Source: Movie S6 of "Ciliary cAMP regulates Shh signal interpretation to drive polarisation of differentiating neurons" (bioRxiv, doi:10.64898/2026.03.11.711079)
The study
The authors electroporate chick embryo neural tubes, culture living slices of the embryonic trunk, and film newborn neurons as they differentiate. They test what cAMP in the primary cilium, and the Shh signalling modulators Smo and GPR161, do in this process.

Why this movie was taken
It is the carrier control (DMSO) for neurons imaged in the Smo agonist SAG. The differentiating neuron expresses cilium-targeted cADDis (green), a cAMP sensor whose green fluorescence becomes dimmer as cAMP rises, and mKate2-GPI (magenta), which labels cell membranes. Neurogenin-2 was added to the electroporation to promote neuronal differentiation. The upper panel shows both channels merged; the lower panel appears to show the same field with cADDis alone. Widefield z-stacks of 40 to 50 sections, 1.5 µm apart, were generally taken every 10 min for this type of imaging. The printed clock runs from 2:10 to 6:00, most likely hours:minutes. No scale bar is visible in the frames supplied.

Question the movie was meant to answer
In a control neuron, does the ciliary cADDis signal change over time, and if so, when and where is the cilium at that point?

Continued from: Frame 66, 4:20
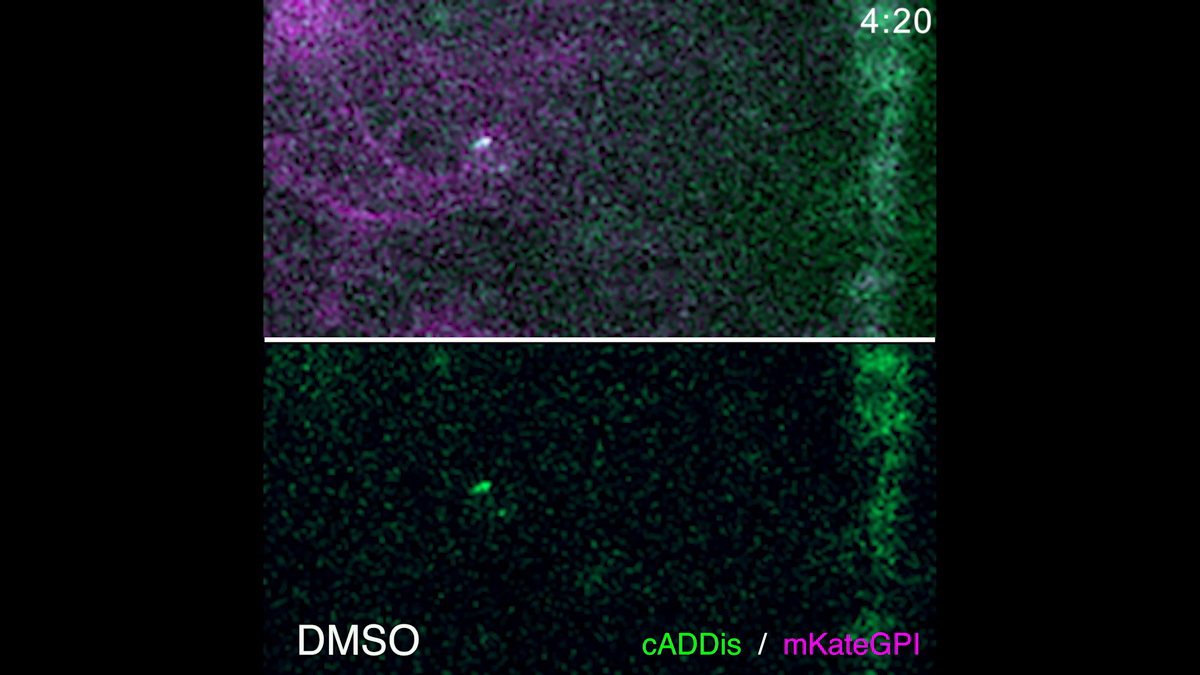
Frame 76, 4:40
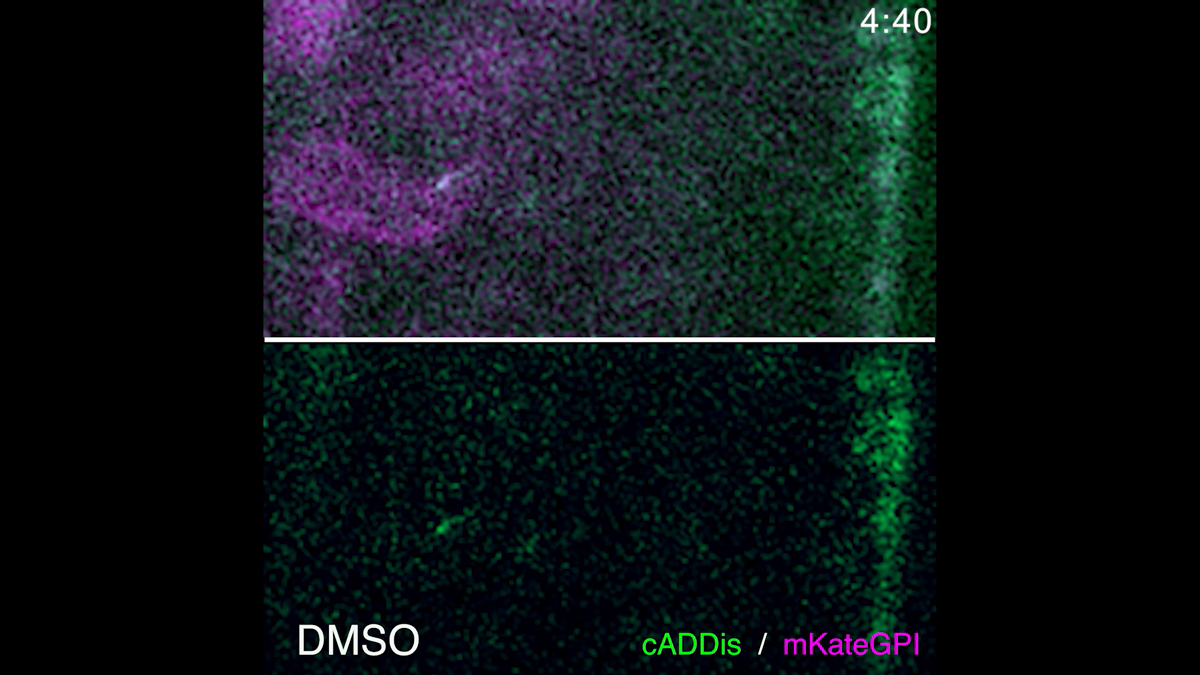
The neuron has resumed its basal withdrawal, and its ciliary cADDis is dimmer than at 4:20 for two time points in a row. The cilium moves basally in both steps, further in the first, while the apical band does not follow, so the withdrawal is real; some of its sideways shift is probably drift. The apical-facing end of the mKate2-GPI-labelled cell draws back with it, again suggesting that cilium and cell end travel together.

Ciliary cADDis nearly disappears at 4:30 and only partly recovers at 4:40, as a thin rod with its fainter end toward the lumen. mKate2-GPI at the cilium also nearly vanishes at 4:30 and returns at 4:40. That shared dip points to tilt or defocus for most of the change, since a cAMP rise alone would leave mKate2-GPI in place. The apical band stays bright, so general bleaching is unlikely. A smaller cAMP rise underneath cannot be excluded.

The soma is now a filled crescent beside the dark zone, which strengthens the view that this zone is an unlabelled neighbour.

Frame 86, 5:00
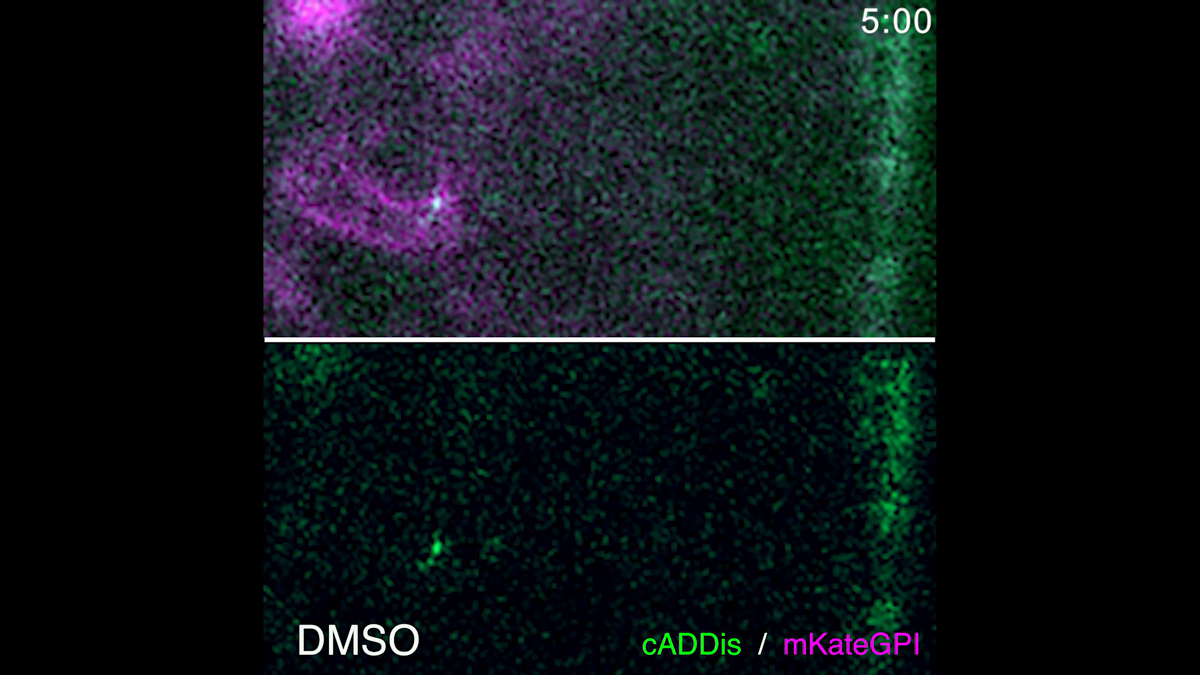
The neuron has drawn its cilium further basally, and ciliary cADDis has recovered, so the 4:30–4:40 dimming was transient and does not show a lasting cAMP rise. Cilium and apical-facing cell end withdraw together by 4:50, while the apical band barely shifts. By 5:00 both have eased back slightly toward the lumen, so withdrawal still proceeds in steps with pauses, perhaps through intermittent actomyosin contraction.

The cilium has also pivoted, from lying nearly along the withdrawal axis at 4:50 to a steep tilt at 5:00, when its signal becomes a compact bright spot with a fainter tail. Changed orientation or focus could explain that brightening, though a brief cAMP fall remains possible.

mKate2-GPI now outlines two edges of a crescent-shaped soma, with the cilium on its concave edge. This supports the dark zone being an unlabelled neighbour. A faint cADDis spot persists on the lumen side and shifts basally too; its origin is unresolved.

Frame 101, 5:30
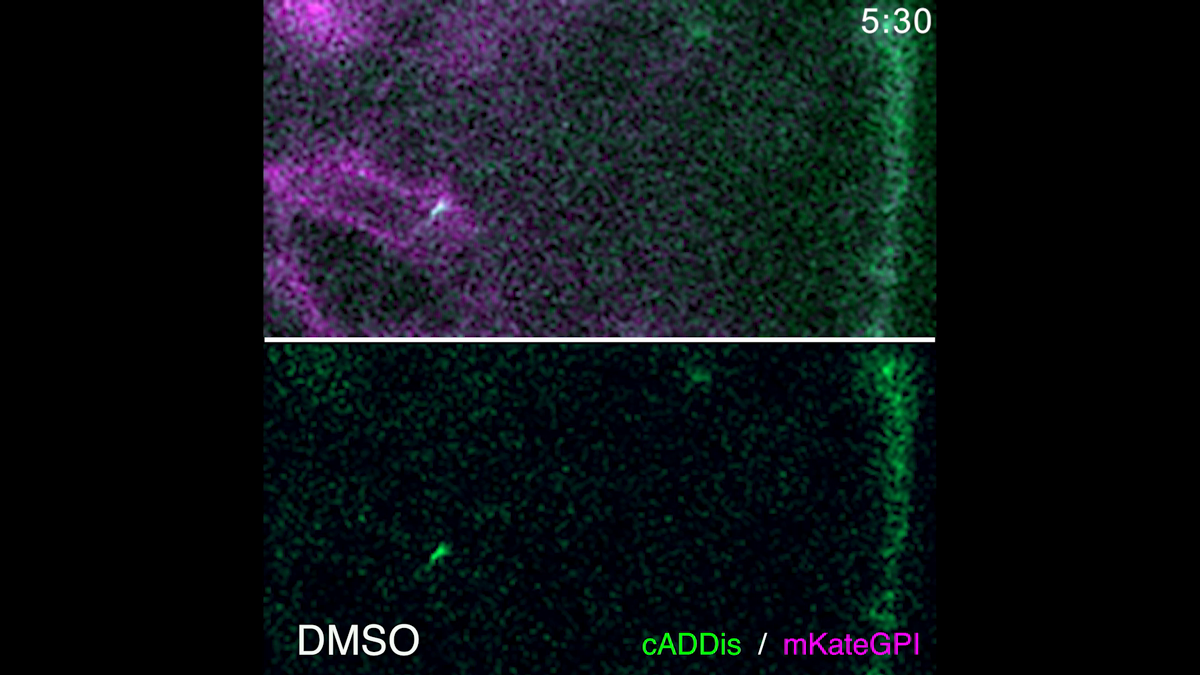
The neuron has paused its withdrawal again while its soma straightens. The cilium steps slightly basally at 5:20 but is back by 5:30, with almost no net change in its distance from the apical band. Meanwhile the crescent seen at 5:00 loses its concave edge: by 5:20 mKate2-GPI marks two nearly straight, roughly parallel edges of an elongated cell. The soma is probably relaxing or reshaping among its neighbours, although a different part of the cell coming into focus could contribute.

The cilium sits near one corner of the apical-facing cell end, with membrane reaching slightly beyond it. Its cADDis is compact and weaker by about a quarter at 5:10, then a bright oblique rod at 5:20 and 5:30, so a sustained cAMP rise is still not evident; orientation and focus could explain both changes. The faint lumen-side spot is lost from 5:10 without joining the cilium, leaving its origin unresolved. Another faint spot, nearer the apical band at 5:30, is probably a different cell's cilium.

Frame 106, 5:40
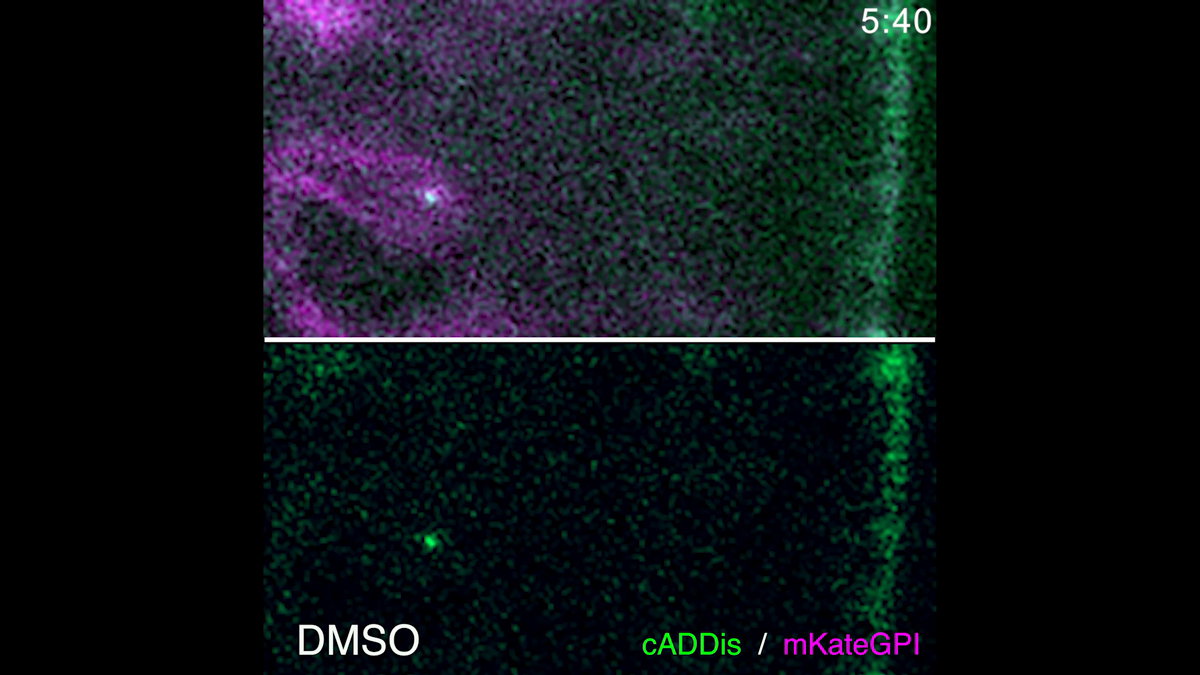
The neuron is probably making another small basal withdrawal, with its cilium and cell end moving together. The cilium shifts slightly toward the soma while the apical band barely moves. The mKate2-GPI-labelled cell end also draws back and looks blunter, which fits membrane being taken into a rounding cell end. This is one short step, so it could still be one of the back-and-forth movements seen since 4:50.

The larger, sideways part of the cilium's movement is shared by the soma edges and by the faint cADDis spot near the apical band, so it is probably tissue drift. Neighbouring labelled membranes do not follow it equally, so some local deformation is also likely.

Ciliary cADDis has gone from an oblique rod to a compact spot with a still-bright core, still overlapping mKate2-GPI. The cilium has probably pivoted toward the viewing axis, though shortening is possible. With no clear loss of peak signal, a sustained cAMP rise is still not evident.

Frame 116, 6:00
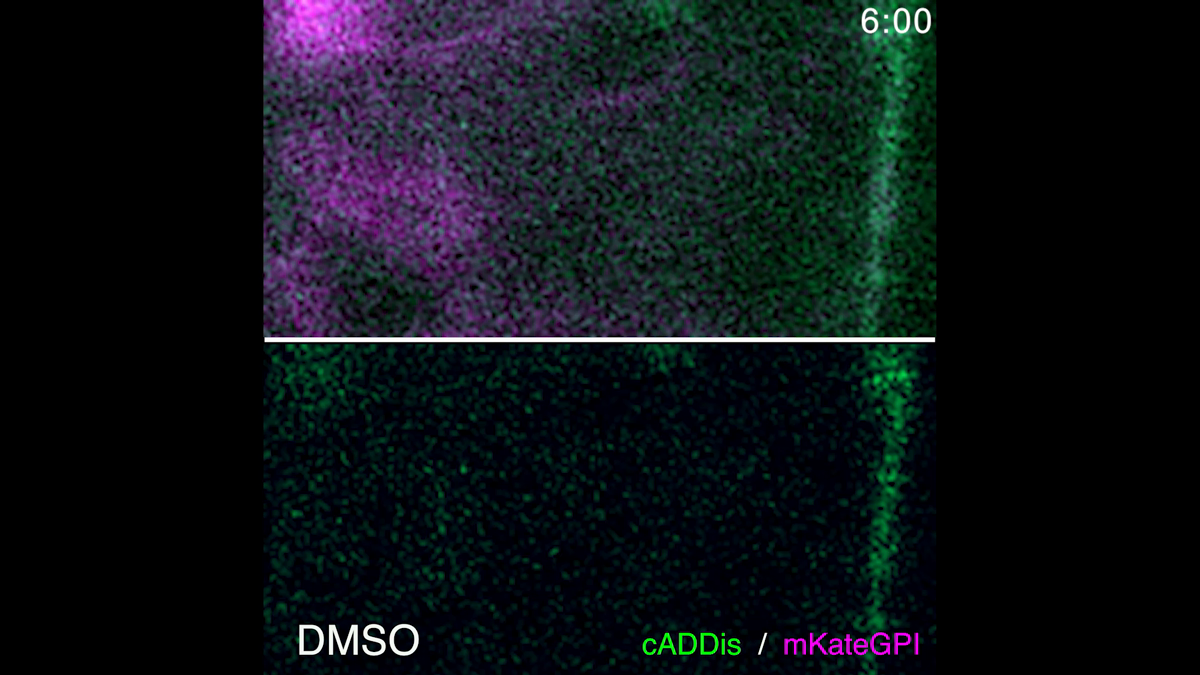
The neuron's ciliary cADDis roughly halves by 5:50 and is lost at 6:00, the strongest loss so far and the change a rise in ciliary cAMP would produce. At 5:50 a weak spot remains at the apical-facing cell end, about as faint as at 4:30, with fainter specks on its lumen side; by 6:00 no discrete cilium can be identified. The apical band loses only about a tenth of its signal over these 20 minutes, so general bleaching does not explain so abrupt a drop.

The cause is less certain. mKate2-GPI at the cilium falls at least as steeply as cADDis by 5:50, although the soma edges are still traceable. A cAMP rise alone would spare that label, so tilt, defocus, shortening or disassembly of the cilium probably contributes. At 6:00 the soma has blurred into a broad patch while thin membranes elsewhere have come into view, so the focal plane or tissue has probably shifted.

The cell end shows no further clear withdrawal. If cAMP did rise, it did so late, with the cilium beside the soma after most withdrawal. Earlier dips recovered, and the clock ends here, so persistence cannot be tested.

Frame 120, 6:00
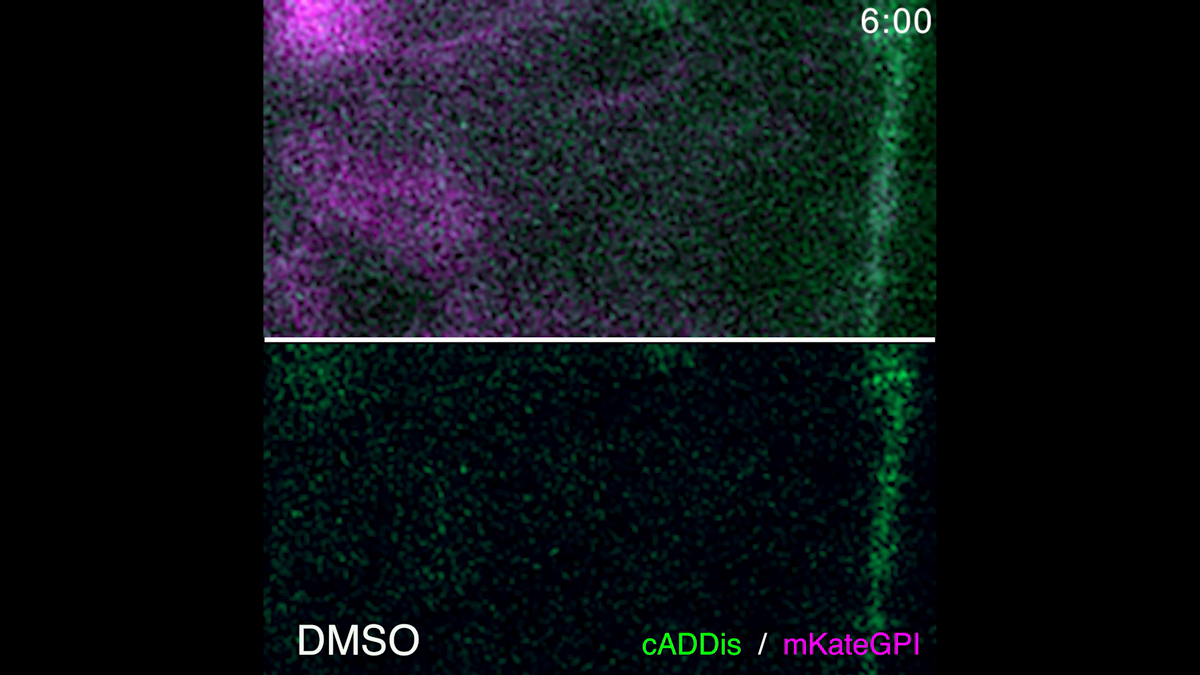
The neuron shows no new behaviour here: the clock still reads 6:00 and even the fine noise pattern is repeated, so this is the last time point held on screen. The continued absence of a distinct ciliary cADDis signal therefore does not show that the dimming persisted.

What the control neuron has shown is stepwise basal withdrawal, with its cilium staying detectable at the apical-facing cell end until 5:50, through several dips that recovered. The strongest fading came only in the last 20 minutes, when the cilium lay beside the soma. A late rise in ciliary cAMP remains a reasonable reading: the apical band's cADDis has declined by nearly half since 3:50, but gradually, whereas the cilium went within two time points. Against it, mKate2-GPI at the cilium fell in the same step and the soma blurred at 6:00, so a focus shift, or a tilted, shortened or lost cilium, cannot be excluded. One neuron without later time points cannot settle this.

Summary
Newborn neurons leave the neuroepithelium by releasing their apical attachment and withdrawing the process toward the soma. Earlier chick work showed that they shed most of the ciliary membrane, keep a small particle at the process tip and rebuild a cilium from it, which GPR161 then enters (PMC7252506). In other cells, ciliary GPR161 sustains cAMP production, while active Smo lowers ciliary cAMP (PMC7017137); DMSO leaves this pathway undriven by SAG.

At 2:10 faint mKate2-GPI seemed to reach the ciliated apical band, with no separate cilium. From 2:20 that link faded, and a cADDis- and mKate2-GPI-positive cilium appeared just basal to the band and moved basally as the faint process shortened, reaching the cell's apical-facing end by 2:50–3:00; detachment itself fell between time points. About three quarters of the separation from the band measured at 5:00 was reached by 3:00. Withdrawal then slowed into steps and pauses, with cilium and cell end often moving together, while the soma curved around a probable neighbour and later straightened. Ciliary cADDis dipped at 3:10, 3:40, 4:00, 4:30–4:40 and 5:10, recovering each time. It roughly halved at 5:50, and no discrete cilium was identifiable at 6:00.

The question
Yes, the ciliary cADDis signal changes, but the movie only partly answers the question of cAMP. The cilium stays detectable while the process withdraws (3:00, 4:00 and 5:00 frames), with transient dips. The strongest loss comes at 5:50–6:00, after most withdrawal, with the cilium last seen at the apical-facing end of the soma. A late rise in ciliary cAMP fits. The apical band loses nearly half its cADDis after 3:50, but gradually, so bleaching does not explain the abrupt loss. The same study's other movies support the reading: in a neuron filmed without drug (Movie S1), a bright cilium beside the soma loses its cADDis within 10 minutes and stays dark to the end, 20 minutes later, while the soma outline stays sharp, whereas in SAG (Movie S7) the cilium is still visible at its last time point, 6:20. However, in this neuron mKate2-GPI at the cilium falls together with cADDis at 4:00, 4:30 and 5:50, and the soma blurs at 6:00, so defocus, tilt, shortening or ciliary loss probably contributes. Without later frames or a dedicated cAMP-insensitive ciliary marker, neither persistence nor cause is settled.

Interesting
1. The neuron withdraws quickly until about 3:00, then slowly and intermittently. An early release of tension may give way to pulsed actomyosin contraction or resistance from neighbours. I am confident of the slowing, but not of the cause. Faster imaging with a myosin reporter, plus acute myosin inhibition after detachment, would test it.

2. The cilium repeatedly changes its apparent orientation, for example between 4:50 and 5:00. It may pivot passively as the cell reshapes, or its base may be actively repositioned. Reorientation is likely, but its three-dimensional path is unknown. A centriole marker with a cAMP-insensitive ciliary marker, imaged in finer z-stacks, would separate pivoting, length changes and cAMP dips.

3. Faint cADDis spots lie on the cilium's lumen side at 3:50, 4:20–5:00 and 5:50. They could be shed ciliary tips, which might remove receptors or sensor, but other cells' cilia or noise are possible. Confidence is low because no separation was seen. Sparse labelling and faster imaging would show whether they originate from this cilium.

